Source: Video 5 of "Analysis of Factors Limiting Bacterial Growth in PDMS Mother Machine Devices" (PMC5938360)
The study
The authors grow E. coli in narrow dead-end channels moulded in PDMS (a "mother machine"), fed by medium flowing past the open end. They vary channel width and length and compare cell growth and dimensions with those in liquid culture.

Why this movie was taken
It is a second example of cells in a 100 µm long channel without bovine serum albumin (BSA), the protein otherwise used to passivate the channel walls. The cells are strain AJ5 (BW25113 background, leuB replaced by tagRFP-T and a kanamycin resistance cassette), in M9 medium with glucose and casamino acids at 28°C. Single panel: phase contrast (grey) overlaid with fluorescence of tagRFP-T (red), which fills the cytoplasm. Only part of the channel is in view; its closed end appears to be at left, with the open end out of view to the right. Channel width is not stated for this movie. Printed clock 0 to 714 min, about 61 distinct frames, so probably about 12 min apart. Scale bar 5 µm.

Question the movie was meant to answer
How do cells in a long, unpassivated dead-end channel grow, and what do their shape and arrangement look like over time?

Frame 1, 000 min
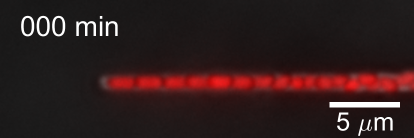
Each rod of E. coli grows by adding wall along its sides at nearly constant width, then divides at mid-cell. In this dead-end channel, division stacks the descendants into a file, and growth should push the whole column toward the open end, where flowing medium carries surplus cells away. Glucose and amino acids reach the deep cells only by diffusion, past every neighbour nearer the mouth that is consuming them. If the closed end is at left, the cells in view lie in the innermost 20 or so µm of a 100 µm channel, probably the poorest-fed stretch. The uncoated walls may also add adhesion or friction. The movie tests whether such cells can grow, keep their shape and push their neighbours out.

At the start, the cells are short. Their tagRFP-T-filled bodies, separated by dimmer gaps at their poles, are spaced about 2 µm apart at the closed end but often only 1 to 1.5 µm apart farther out, where tilting probably foreshortens them. Such stubby cells fit slow growth or recent arrest, perhaps carried over from a dense loading culture, but one frame cannot show growth rate. The innermost cells lie end to end, while those toward the mouth tilt and overlap, so the column spans about 1.0 µm there against 0.85 µm at the closed end. One cell is brighter than its neighbours, indicating more tagRFP-T or a thicker light path; all retain cytoplasmic protein, which does not prove they are growing.

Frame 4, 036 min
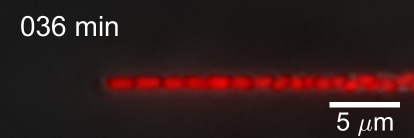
The deep cells are barely growing, if at all. Each cell keeps its length, its neighbours and its place through 36 min; none constricts or splits, and the tilted pair toward the mouth stays put. Elongation adds up along a dead-end file: a doubling time of 60 to 90 min, a plausible guess for well-fed E. coli in this medium at 28°C, would have pushed the mouthward end of this roughly 20 µm column several µm outward. That favours slow growth or arrest over mere shortness after recent division.

The cause remains open. Neighbours nearer the mouth may be consuming the glucose and amino acids first, the cells may still be in lag after loading, or a jammed column on uncoated walls may be resisting expansion. The cells keep their tagRFP-T, so no gross lysis is evident, but this stable protein would persist in arrested cells. The pale rim fading at the innermost pole probably reflects focus or contrast, not growth into the end.

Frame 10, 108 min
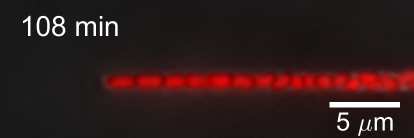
The deep cells remain essentially arrested. Over another 72 min each cell keeps its length and neighbours, none divides, and the tilted cells toward the mouth hold the same order. If this roughly 20 µm file had lengthened by even half a micrometre, its mouthward cells should have shifted noticeably. They did not, so any net elongation is only a few percent at most, which puts the doubling time of the inner cells at many hours or more.

The tilted stretch does spread slightly sideways, from about 1.0 to 1.05 µm across, while the closed-end file hardly changes. The step is small, but it may mean that cells there, or beyond them, are growing and packing more tightly instead of pushing the file along. A brief lag after loading now looks less likely, though a long one is still possible. Starvation by consumers nearer the mouth fits the still inner cells well, and so does a column jammed in the channel. The cells hold their outlines and tagRFP-T, with no gross lysis. Without growth to dilute it, this stable protein would persist even if synthesis had stopped.

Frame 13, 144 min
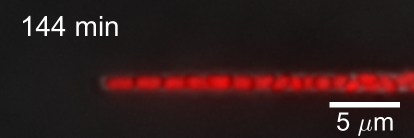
The inner cells did not visibly grow over these 36 min: none elongates or constricts, and the innermost file and the tilted cells toward the mouth keep their order and spacing. The arrest has now lasted 144 min, roughly two doublings at the rate guessed earlier for well-fed cells, so a brief lag after loading becomes still harder to defend.

This stillness does not mean the whole channel is idle. The tilted stretch goes on broadening slightly, to about 1.1 µm across, as if growing cells there or nearer the mouth were compressing the column when they cannot push it outward freely. Starvation of the deep cells and jamming therefore both remain possible, and may act together. The pale rim at the innermost pole is stronger again without the cells advancing, which supports focus or contrast as its cause. The cells still hold their tagRFP-T, so their envelopes are probably intact, but that does not show they are metabolically active.

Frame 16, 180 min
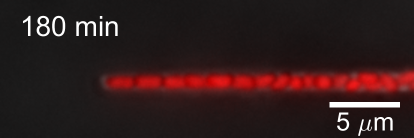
The deep cells stay arrested lengthwise through 180 min: none elongates, constricts or divides, and the column does not advance toward the mouth. What has changed since the start is its breadth. The tilted cells now span about 1.1 µm across the channel instead of 1.0 µm, and the middle of the file about 0.95 instead of 0.9 µm, while the closed-end file has barely widened. A focus change should broaden all of them alike, so the packing is probably tightening sideways, as expected if growth among or beyond these cells is building pressure in a column that cannot slide.

The tagRFP-T pattern fits little growth in the inner cells. The brighter cell in the inner file is still brighter than its neighbours, and no cell clearly dims or brightens. In a growing lineage, volume increase dilutes existing protein while new synthesis replaces it, and division hands each cell's pool to its daughters. Here each inner cell seems simply to keep the pool it began with, although overlay brightness is too coarse to exclude slow turnover. Jamming is thus likely, but it does not exclude nutrient depletion in the deepest cells.

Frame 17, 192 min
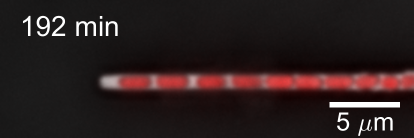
The arrested column suddenly loosens and slides toward the mouth, and growth cannot be the main cause. The innermost cell leaves the closed end by about 1 µm, while the brighter fifth cell, if its brightness identifies it correctly, moves about 4 µm. Wide gaps open between the cells. Growth would push neighbours while keeping them in contact; here they come apart, so fluid must have filled the spaces.

The column also narrows at once: toward the mouth, cells that had spanned about 1.1 µm fall into a mostly single file about 0.86 µm across. The first three tagRFP-T-filled bodies become 0.2 to 0.35 µm longer in the same step, and the fourth perhaps more. Cells that had been squeezed or tilted would lengthen in view like this when pressure drops, so release of packed cells nearer the mouth is the likeliest trigger, with a flow disturbance as an alternative. Individuals in the tilted part cannot be followed across this step. Such mobility argues against permanent adhesion to the uncoated walls. Because phase contrast changed too, paler tagRFP-T need not mean protein loss. The loosening may improve nutrient access, but renewed growth is not yet shown.

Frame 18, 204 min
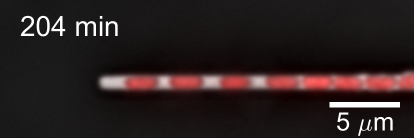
The loosened column keeps spreading toward the mouth, so the release was not a single jolt. Displacement grows outward along the file: about 0.5 µm for the innermost cell, 1 µm for the second, 1.7 µm for the third, and nearly 3 µm for the fourth and beyond. Gaps widen around the inner three cells, while the fourth to seventh move almost as a block. Their tagRFP-T-filled bodies scarcely lengthen and none clearly divides, so growth of these cells does not explain the motion.

Space has probably opened nearer the mouth, and the deep cells are drifting into it. Thermal motion in a single file could produce this graded spread, as could a slow outward fluid pull leaking past the cells; weak swimming is also possible. The cells' continued sliding further argues against firm wall adhesion. The wider gaps might ease nutrient diffusion, but 12 min is too short to judge whether growth will resume.

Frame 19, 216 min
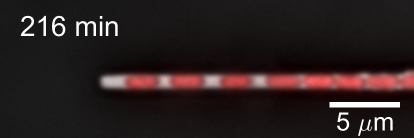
The column has stopped spreading: over these 12 min the inner three cells keep their places and the fluid gaps between them to within about 0.1 µm, and the outer block barely moves. Freely diffusing or swimming cells should have wandered across such gaps, so I would now favour a brief outward pull or release over my earlier suggestion of thermal drift. Something also holds the cells in place, probably a snug fit or weak, reversible sticking to the uncoated walls; the earlier slide ruled out only permanent attachment.

The gaps sharpen the growth test. The inner cells no longer press on one another, so jamming by neighbours cannot by itself stop them elongating. A well-fed cell at the doubling rate guessed earlier would gain roughly 0.2 to 0.3 µm in 12 min. The tagRFP-T-filled bodies of the third to fifth cells look longer by perhaps 0.1 µm, a hint of resumed growth but within measurement error. None divides.

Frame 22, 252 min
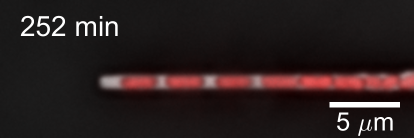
The inner cells have probably begun to grow, strengthening the hint at 216 min. In 36 min the tagRFP-T-filled bodies of the first four cells lengthen by roughly 0.2 to 0.4 µm each, while the fluid gaps between them narrow. Width stays about constant, as expected if wall is being added along the sides. Drift alone could close gaps but not lengthen cells. Part of the gain appears in the first 12 min and may be focus or blur, so the rate is uncertain; taken at face value it implies a doubling time of roughly 3 to 5 h, still slow.

The brighter fifth cell also shifts about 0.3 µm toward the closed end, so cells nearer the mouth are probably pushing inward as they expand, though a slow fluid return could do the same. Loosening may have let in fresh nutrients, but it also relieved packing, so growth now does not separate starvation from jamming. A faint mark across the seventh cell could be an early septum or a tilted neighbour; no division is clear.

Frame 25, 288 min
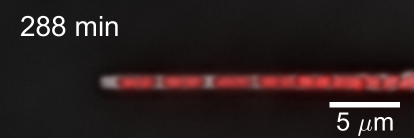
The inner cells keep growing at about the same pace as before, and their elongation is using up the fluid space left when the column loosened. The tagRFP-T-filled bodies of the first three cells lengthen by about 0.2 to 0.35 µm in 36 min at roughly constant width, and the pale fluid gaps shrink to match. That implies a doubling time of roughly 3 to 5 h, the innermost cell again being the slowest. Blur at the poles leaves the exact rate uncertain.

The innermost cell's inner pole advances about 0.25 µm toward the closed end, and the brighter fifth cell also shifts inward, while the tilted cells nearer the mouth hold their places. Their resistance probably directs expansion into the inner gaps, displacing fluid past the cells, though a slow fluid return could contribute. Remaining gaps mean direct neighbour contact is not what limits the inner cells, making poor nutrient supply or slow recovery more plausible. The slower growth of the deepest cell fits the former, though three cells are few. A faint dip across the fifth cell's middle may be an early septum; no division is clear.

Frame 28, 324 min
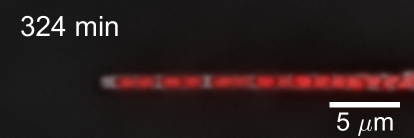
The inner cells keep elongating slowly, and the fifth cell may now be completing division. Its tagRFP-T fill has split at mid-cell into a brighter inner half and a dimmer outer half, a contrast that appears by 312 min and persists at 324. A cytoplasmic protein should even out within seconds if the halves were still joined, so a lasting difference suggests a closed septum, strengthening the faint dip seen at 288 min. Unequal focus or slight tilt could mimic this. The fourth cell shows a similar inner-outer difference only at the last time point, so its division is more tentative.

The fourth and fifth cells edge roughly 0.1 to 0.3 µm toward the closed end, and the innermost pole creeps inward again, while the tilted cells nearer the mouth hold still. Slow expansion therefore still goes into the remaining fluid gaps. The first two cells also look two-lobed, probably early constriction or replicated nucleoids displacing tagRFP-T, but neither has clearly divided.

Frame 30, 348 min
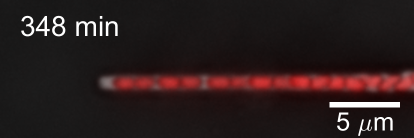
The inner cells keep growing slowly into the remaining fluid space, and the fourth cell's division now looks more likely. Its inner half stays brighter in tagRFP-T than its outer half through 336 and 348 min, and the whole cell lengthens by perhaps 0.2 µm. It shifts about 0.3 µm inward, and the third cell does nearly the same, against only 0.1 to 0.15 µm for the first, second and fifth. The tilted cells toward the mouth hold still, so they probably continue to backstop this expansion. The inner three elongate by only about 3% together, near the measurement limit but consistent with a doubling time of many hours.

The first three cells now also show two lobes, with the inner one brighter. Independently closed septa should give bright halves facing either way, so this shared polarity suggests a common tilt or focus effect and weakens my use of unequal brightness as evidence for closure. The paired lobes still fit several cells approaching or completing division, but no daughters visibly separate.

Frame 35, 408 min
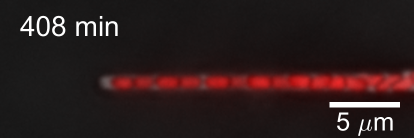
The inner cells have slowed further, and what progresses among them is subdivision rather than elongation. Over 60 min the first three cells and the fluid gaps between them hold position to within about 0.1 µm, and the innermost pole creeps inward by no more than that. Any lengthening is near the measurement limit, so the doubling time is probably 10 h or more. Fluid still separates the innermost cell from the closed end, so neighbour contact alone does not explain the slowdown; scarce nutrients at this depth fit better, though wall friction could contribute.

The third cell's tagRFP-T fill becomes more clearly split into a bright inner part and a shorter, dimmer outer part, a pattern that persists from about 372 min. The fourth keeps a similar split. This makes closed septa more plausible, and division without much growth would yield the short cells typical of starved E. coli. But every dim half still faces the mouth, so a shared tilt or focus difference remains possible, and no daughters separate. The tilted cells nearer the mouth are not idle: they now span about 1.05 µm across the channel, against 0.86 µm at 216 min, so growth there is probably packing the column more tightly.

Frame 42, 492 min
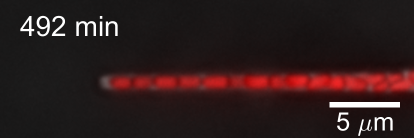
The inner cells stay almost arrested while the cells nearer the mouth press together more and more tightly. Over 84 min the tilted stretch broadens from about 1.05 to 1.2 µm across the channel as its cells slide partly alongside one another, but the closed-end file widens only by a few hundredths of a micrometre. Growth among or beyond the tilted cells, unable to push the column out freely, probably drives this.

The same pressure seems to reach inward. The first two cells creep about 0.1 µm toward the closed end and the fourth and fifth about 0.2 µm, a pattern expected if the push comes from the mouth side; if the innermost cells were doing most of the growing, they should have moved most. These shifts barely exceed measurement error.

The paired tagRFP-T bodies in the inner cells persist, and the dark boundary within the first cell remains distinct. Lasting for hours, this fits completed septa between short daughters that have no room or force to separate, but replicated nucleoids could still mimic it. Scarce nutrients remain the likelier brake on the deepest cells, with mounting pressure as a second one.

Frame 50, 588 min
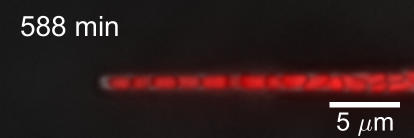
The deep cells still barely grow, but the column is being compacted from its mouthward side. Over 96 min the first two cells edge about 0.1 µm toward the closed end, and the fourth and fifth 0.2 to 0.3 µm. The first two cells gain no measurable length, so they are mostly being carried inward as the last fluid is squeezed past them. The fourth cell's inner half may lengthen slightly, and the visible part of the third cell's dim outer half narrows against it to perhaps 0.5 µm. Loss of that much cell is unlikely without lysis, so it is probably being tilted or overlapped by its neighbours.

The tilted cells go on repacking: their boundaries shift gradually, by 576 to 588 min several lie more lengthwise, side by side, and the stretch widens from about 1.2 to 1.26 µm. These cells are therefore being pressed, not merely holding the file back. Growth among better-fed cells nearer the mouth is probably the source, though a slow fluid return could contribute to the inward creep. The paired tagRFP-T bodies persist without separating, so division stays likely but unproven.

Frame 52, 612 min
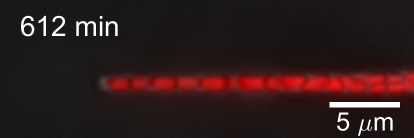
The deep cells show no measurable growth or division over these 24 min. The inner cells hold still to 600 min, then shift together by about 0.1 µm toward the closed end by 612 min. The pale rim beyond the innermost pole moves by a similar amount, so slight stage drift is a likelier cause than compaction. I would therefore trust the earlier inward creep less where it was uniform along the file, although the differences between cells and the gap closure cannot come from drift alone.

The tilted cells toward the mouth keep the lengthwise, side-by-side packing they had reached by 588 min, so that repacking has lasted but has not visibly advanced. The paired tagRFP-T bodies also keep their spacing and relative brightness. Near-arrest with little net protein turnover still fits poor nutrient supply at this depth, but stillness over 24 min does not exclude very slow growth or wall resistance.

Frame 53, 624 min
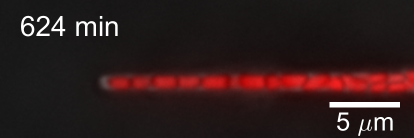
The deep cells did not measurably grow or divide in these 12 min. The inner file sits up to about 0.1 µm closer to the mouth with its spacing essentially unchanged, roughly undoing the inward step at 612 min. Real compaction, backed by packed cells nearer the mouth, should not simply reverse like this, so the reversal supports stage drift for that step. The pale rim beyond the innermost pole is stronger again without the cell advancing, in keeping with a small focus change rather than growth.

The paired tagRFP-T bodies keep their lengths and separations, and the cells toward the mouth keep their repacked arrangement. A doubling time of 10 h would add only about 1% to each cell's length in 12 min, far below what can be resolved here, so this stillness fits both arrest and very slow, nutrient-limited growth. Retained tagRFP-T again argues against gross lysis, but not for active metabolism.

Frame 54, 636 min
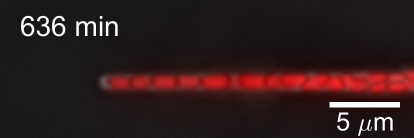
The deep cells did not measurably grow, divide or move along the channel in these 12 min. The inner cells keep their places to within about 0.1 µm, and their paired tagRFP-T bodies hold the same lengths and relative brightness. The inward step at 612 min has therefore not resumed, leaving stage drift as its best explanation.

The cells toward the mouth keep their side-by-side arrangement but still spread across the channel, now spanning about 1.3 µm, roughly half as much again as at 216 min. This step is small, and part of it may be focus because the inner file looks slightly wider too, but it continues a rise lasting hours. Pressure from growing cells therefore probably goes into tighter packing, and perhaps into bending the soft PDMS walls, instead of shifting the file. A dark boundary at the start of the tilted region looks slightly crisper, more likely from focus or tilt than from a new septum. Arrest and very slow, nutrient-limited growth of the inner cells still cannot be told apart over so short an interval.

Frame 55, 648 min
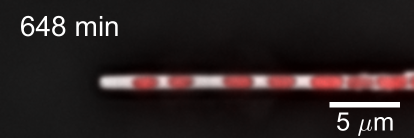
The packed file has been released again, as at 192 min, and it slides further this time. The innermost body moves about 1.7 µm from the closed end, the second nearly 3 µm, and the third to fifth roughly 5, 6.5 and 8 µm, if they keep their order. In the same step the mouthward stretch collapses from about 1.3 µm across, with cells side by side, to a mostly single file about 0.86 µm across. Bodies lengthen by 0.3 µm or less, far too little to account for the slide. Sudden loss of the pressure built up in the packed column, probably when cells nearer the mouth gave way, explains both changes; a flow disturbance could have triggered it.

The slide also tests division. The neighbouring tagRFP-T bodies now stand apart as short cells about 1.6 to 2.3 µm long, with roughly 1 to 2.5 µm of fluid between them. Nucleoids inside one cell could not separate like this, so the septa of the inner pairs had probably closed, leaving daughters pressed together. The third pair's dim outer body, mostly hidden before, now lies nearly 2 µm long, as if it had been tilted or overlapped. It and the second body stay dimmer than their partners, whereas the third and fourth now match, so tilt or focus explains only part of the earlier contrast. Such mobility again argues against permanent wall adhesion. The paler tagRFP-T accompanies the phase change, so it need not mean protein loss.

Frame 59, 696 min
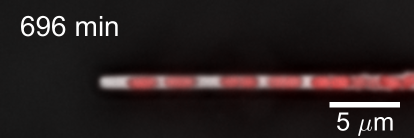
The deep cells are growing faster than at any earlier time in the movie, soon after the slide loosened them. The first four tagRFP-T-filled bodies lengthen step by step at nearly constant width, by roughly 0.3 to 0.7 µm in 48 min, while their midpoints shift by less than about 0.3 µm. Each therefore extends into the fluid at its ends and narrows the gaps, which drift alone could not do. The doubling time is about 2 to 3 h, although some early gain may be a contrast change. The innermost cell is the slowest, as it was after the first slide.

These cells were evidently alive and able to resume growth quickly. The slide probably drew in fresher medium: the larger displacement is followed by faster growth than at 216 to 252 min, and the earlier slowdown came while gaps remained. The deepest cell has free fluid on both sides yet grows slowest, which also favours limited nutrient supply over contact with neighbours. But the slide relieved the built-up packing pressure at the same moment, so that contribution cannot be removed. A faint dip in the third and fourth cells may be nucleoid segregation or an early septum; neither divides.

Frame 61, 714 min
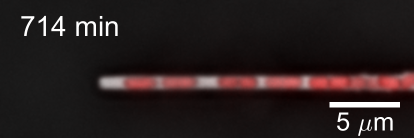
The inner cells keep elongating at nearly constant width. In 18 min the first four tagRFP-T-filled bodies lengthen by roughly 0.1 to 0.25 µm, the third gaining least. Their outer poles hold within about 0.1 µm and their inner poles advance toward the closed end, consistent with cells nearer the mouth still backing them. Doubling would take very roughly 2 to 5 h, but drift and focus are comparable to these gains, so slowing since 696 min is possible but not shown.

The third cell's mid-cell dip sharpens and a narrow boundary crosses the fifth, so both may be forming septa; segregated nucleoids could mimic this, and no daughters separate.

Over the movie, deep cells stayed short and nearly arrested when packed, then grew after each loosening, fastest after the larger slide. While they stood still, the column nearer the mouth slowly widened, then narrowed abruptly at each slide, so growth there was probably building pressure that the slides released. Limited nutrient exchange best explains the arrest of the deepest cells, because growth faded while fluid gaps remained and the innermost cell grew slowest. Without a nutrient measurement, however, relief of pressure remains a rival cause of the restarts. The two slides rule out permanent wall adhesion, although friction on the uncoated walls may help hold the column until it gives way.

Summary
E. coli* rods elongate along their sides and divide at mid-cell, so a dead-end channel fills with a file of descendants that should be pushed toward the mouth. Deep cells depend on nutrients that diffuse past consuming neighbours. Here the innermost cells stayed short and essentially arrested from 0 to 180 min, while the tilted cells nearer the mouth spread from 1.0 to 1.1 µm across the channel. By 192 min the file had abruptly slid outward, fluid separated the cells, and the column had narrowed to about 0.86 µm, which growth cannot explain. It stopped spreading by 216 min. The inner cells then elongated until about 300 to 324 min, doubling every 3 to 5 h, and their tagRFP-T-filled bodies reached about 3 µm and became two-lobed. Elongation faded while the lobes sharpened, and the mouthward stretch widened steadily to about 1.3 µm by 636 min as its cells repacked side by side. A larger slide at 648 min collapsed it to single file again and separated the lobes, showing that division had probably already finished. The separated cells then elongated at nearly constant width, doubling every 2 to 3 h to 696 min, and were still lengthening at 714 min.

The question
The movie answers it partly. Deep cells in this unpassivated channel grow intermittently: near arrest when packed (0 to 180 and 408 to 636 min), slowly after the first slide (216 to about 300 min) and fastest after the second (648 to 696 min), still slower than the 72 min doubling the authors' supplement gives for liquid culture. They remain rods, about 1.4 to 2 µm long when packed and 2.2 to 3 µm after growth, with no filaments. The innermost cells form a single file; those toward the mouth tilt or lie side by side as packing tightens (0 and 612 min). The slides exclude permanent wall adhesion. Nutrient limitation best fits the deepest cells, because growth faded while gaps remained and the innermost cell grew slowest after both slides, but pressure relief remains possible. The mouth is out of view. The paper's other long-channel movie without BSA shows the same slow widening and sudden release, and its BSA-coated one also packs side by side before loosening, so this behaviour probably does not need uncoated walls; the coating's effect on growth remains unknown.

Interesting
First, the column slowly widens and then snaps narrow at each slide (180 to 192 and 636 to 648 min). This looks like growth pressure building and being released. I am confident of the width cycle, less so of pressure as its cause: cells may simply fill spare width, or the soft PDMS walls may bulge. Image the whole channel with fluorescent dye in the PDMS to track its walls.

Second, each slide preceded growth, so slides may act as feeding pulses. The sequence is clear, but the cause is only moderately supported, from two events that also released pressure. Put a dye in the medium, and trigger slides using fresh or nutrient-free medium.

Third, the inner cells probably divided with little elongation between 324 and 612 min, leaving short daughters that separated only at 648 min. This could be reductive division as nutrients run out. In two of the three innermost pairs the body facing the mouth stayed dimmer in tagRFP-T after separation, so a real difference in content or thickness is possible; the other pair evened out, so tilt or focus contributed. I am fairly confident of division, less so of its timing, and unsure of the brightness difference. Label FtsZ, membrane and nucleoids, and take calibrated z-stacks.

